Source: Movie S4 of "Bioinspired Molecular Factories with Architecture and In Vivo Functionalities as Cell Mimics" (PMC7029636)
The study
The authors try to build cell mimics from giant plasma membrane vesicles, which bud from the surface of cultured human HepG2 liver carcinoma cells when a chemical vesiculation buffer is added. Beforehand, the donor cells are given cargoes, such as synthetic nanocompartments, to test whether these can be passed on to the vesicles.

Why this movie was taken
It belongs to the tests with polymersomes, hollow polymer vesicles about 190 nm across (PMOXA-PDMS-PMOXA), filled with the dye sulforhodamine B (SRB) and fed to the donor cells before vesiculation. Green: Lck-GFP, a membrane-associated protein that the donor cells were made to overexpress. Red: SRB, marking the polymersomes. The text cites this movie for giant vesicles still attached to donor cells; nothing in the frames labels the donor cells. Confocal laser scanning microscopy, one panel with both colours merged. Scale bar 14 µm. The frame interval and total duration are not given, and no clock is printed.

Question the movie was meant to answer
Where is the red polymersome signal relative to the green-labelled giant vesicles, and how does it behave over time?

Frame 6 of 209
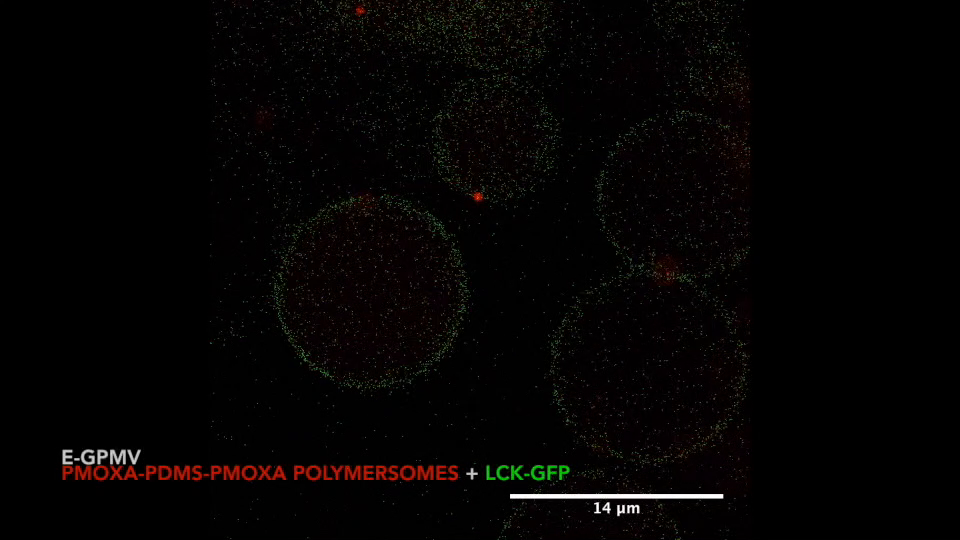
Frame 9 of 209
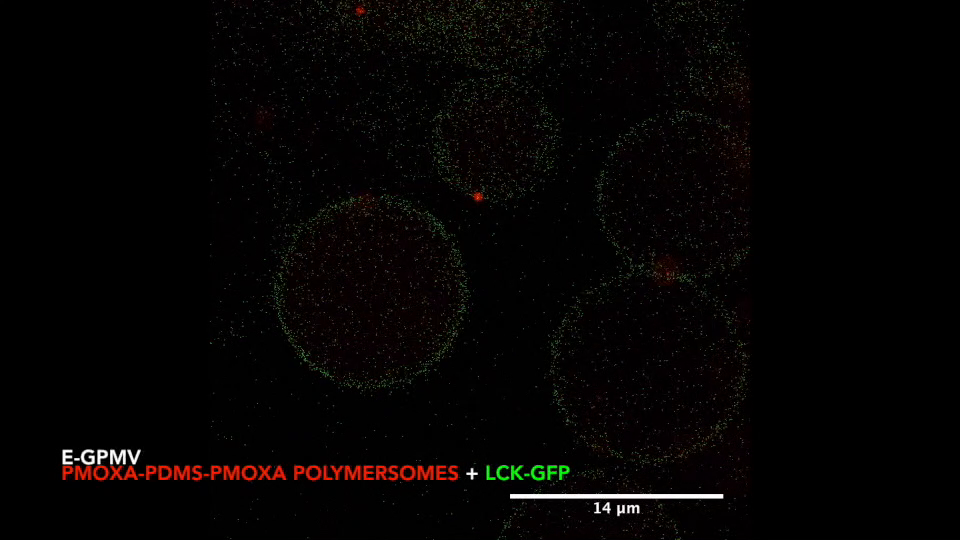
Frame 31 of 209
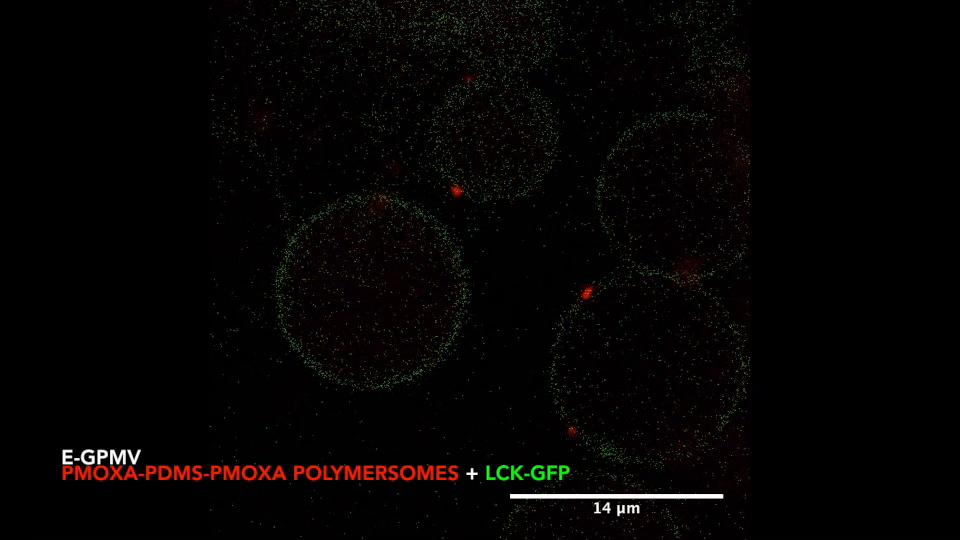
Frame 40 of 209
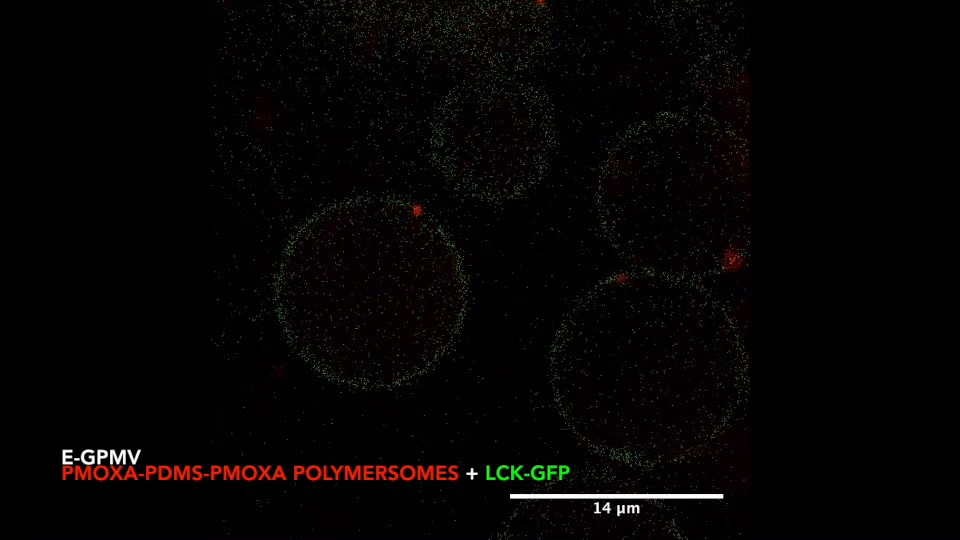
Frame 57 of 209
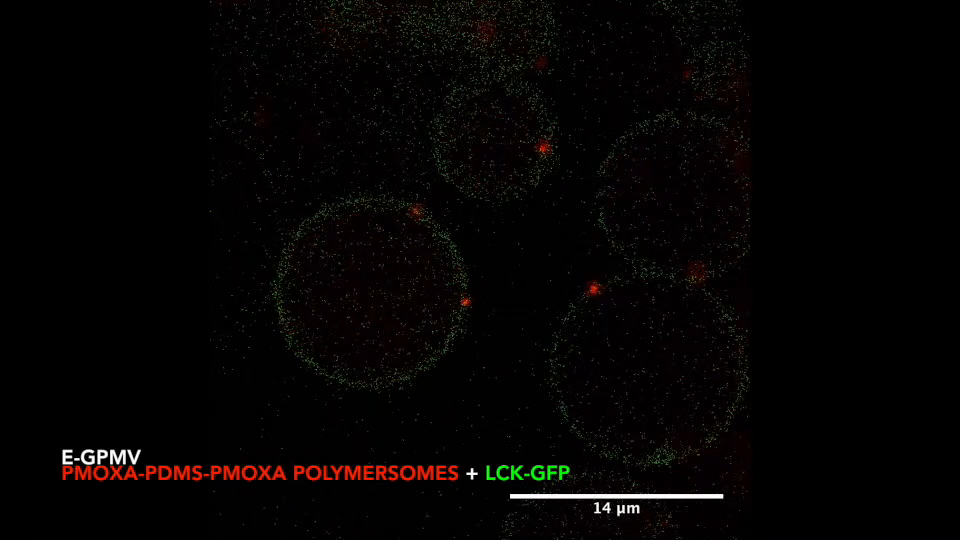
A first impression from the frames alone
Polymersomes stay at the vesicle membrane but slide along it. Seen: in the notes' count, 78 of 91 sharp SRB spots away from the diffuse upper region lie within 0.6 µm of an Lck-GFP rim, a band covering about 16% of the area. Spots shift independently, with reversals, while the vesicles stay still. Nothing sharp clearly roams a lumen, whereas the study's companion liposome movie does show lumenal cargo. Inference: the polymersomes adhere loosely to a fluid membrane and diffuse laterally. If they are on the outer face, the movie shows surface decoration rather than passed-on cargo; if on the inner face, it shows membrane-bound cargo. The background predicts neither. The side is unresolved, because a bound 190 nm particle would sit only about 0.1 µm off the membrane.

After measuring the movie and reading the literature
Polymer capsules slide along vesicle membranes
Tiny dye-filled polymer capsules sit on the edge of the giant cell-derived vesicles (119 of 135 sightings) and shift along it rather than floating through the interior, which the authors already report, although neither their images nor mine show whether the capsules are on the inner or the outer face.

Untested first: nothing here shows which membrane face carries the polymersomes, no frame interval is known, and whether neighbouring spots move independently cannot be judged (3 linked pairs).

Giant vesicles from polymersome-fed liver cells should, as cell mimics, carry the polymersomes inside. Here the red polymersomes ride the green rim. After removing repeated frames, 49 acquisitions remain. Of 135 sightings outside the hazy regions, 119 lie within 0.6 µm of a rim, in a band covering 17.5% of the area. Three of four vesicles had no interior spot; the smallest had seven, perhaps because it was cut off-equator. The same detector found 81 of 159 liposome sightings deep inside one vesicle, although liposomes also occurred near its rim.

The spots shift along the rim. On three of four vesicles, a spot's nearest neighbour in the next acquisition is closer than in shuffled data, and steps go both ways (A 17 and 15, B 7 and 7, D 7 and 10). Reversals are common on A, mixed on D and rare on B. Loose binding with lateral diffusion fits best; binding itself is inferred, and spots crossing the focal plane could mimic some steps.

Rim location recurs in three of three other polymersome movies opened: by eye, in the authors' tracks, a few of which cut inward, and in 54 of 69 sightings around a GFP-filled vesicle.

The authors report it. They write that, unlike liposomes, 'polymersomes moved along the membrane, which might indicate a slight interaction with the inner interface', and show rim spots in Figs 3A, S12, S15 and S16. Fig. 3A's scheme nevertheless says 'Free diffusion'. Particles diffusing on fluid membranes are known elsewhere.

The face remains open. Offsets from the rim point outward on A, inward on C and neither way on B and D. In the GFP-filled movie the mean is zero within error; a bright subset chosen afterwards leans outward, but its interval includes zero in two of three reruns. Free particles occur in the medium here and there, so outside adsorption has a source. TEM arrows on collapsed vesicles do not decide it. I found no outside-addition or quenching control in the passages read. The inner face is the authors' tentative inference; these movies neither support nor overturn it.

Verdict: a real observation, already in print; the doubt about the face is a fair criticism, not a finding.

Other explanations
(1) Inner face, the authors' reading: about 0.55. For: fed cells are full of red cargo; arrows in TEM of collapsed vesicles mark polymersome-like structures (Fig. S13), which does not by itself show the face. Against: no outside-addition or quenching control found in the passages read; offsets do not point consistently inward. (2) Outer face or a mixture: about 0.45. For: sharp spots in the medium here and 15 of 69 in s009. Offsets, all: A +0.028 µm (bootstrap 0.007 to 0.050), B +0.099 (-0.031 to 0.215), C -0.047 (-0.086 to -0.005), D -0.014 (-0.047 to 0.022): A outward, C inward, B and D neither. In s009 the near-rim mean is -0.03 to 0.00 µm against the red lumen edge; the 33 brightest of about 54 near-rim sightings average +0.07, with intervals -0.008 to 0.147, 0.004 to 0.144 and -0.005 to 0.157 in three reruns, and +0.10 against the green edge; the brightness cut was post hoc. (3) Free lumenal particles caught at the rim by chance: under 0.03 for A, C, D; not excluded for B. (4) Repeated frames, drift or channel shift: under 0.03; duplicates removed, rims stationary, red and green fits agree to about 0.01-0.03 µm on A, C, D. (5) Spots passing through the plane, creating apparent steps: a contributor, about 0.15 as the main cause of the apparent sliding.

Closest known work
Nearest: PMC7029636, the source paper (opened: text passages, figures, supplement): same system, same observation, same liposome contrast. Left as new: only the counts, and that the face is not established. PMC10214445 (opened, passages): dumbbell colloids diffuse on a GUV surface before wrapping and on the inside after; larger ligand-bound particles, synthetic membrane. PMC8517973 (opened, passages): tethered lipid nanovesicles diffuse on a fluid supported bilayer; planar, designed tethers. Abstract openings only: PMC11025115 (rod-like particles on GUVs), PMC5751824 (GPMVs as carriers). My searches returned no other paper on polymersomes carried in GPMVs.

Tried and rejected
Face from radial offset in the main movie: signs conflict. Face from the GFP-filled movie: overall zero; only a post hoc bright subset leans outward, and its interval includes zero in 2 of 3 reruns. Independence of spots on one rim: 3 pairs, too few. Frame interval from Fig. 4C: no visible match, so the diffusion coefficient in my first draft is withdrawn. My first draft also called the bright subset 'the brightest third'; it is 33 of about 54, roughly three fifths.

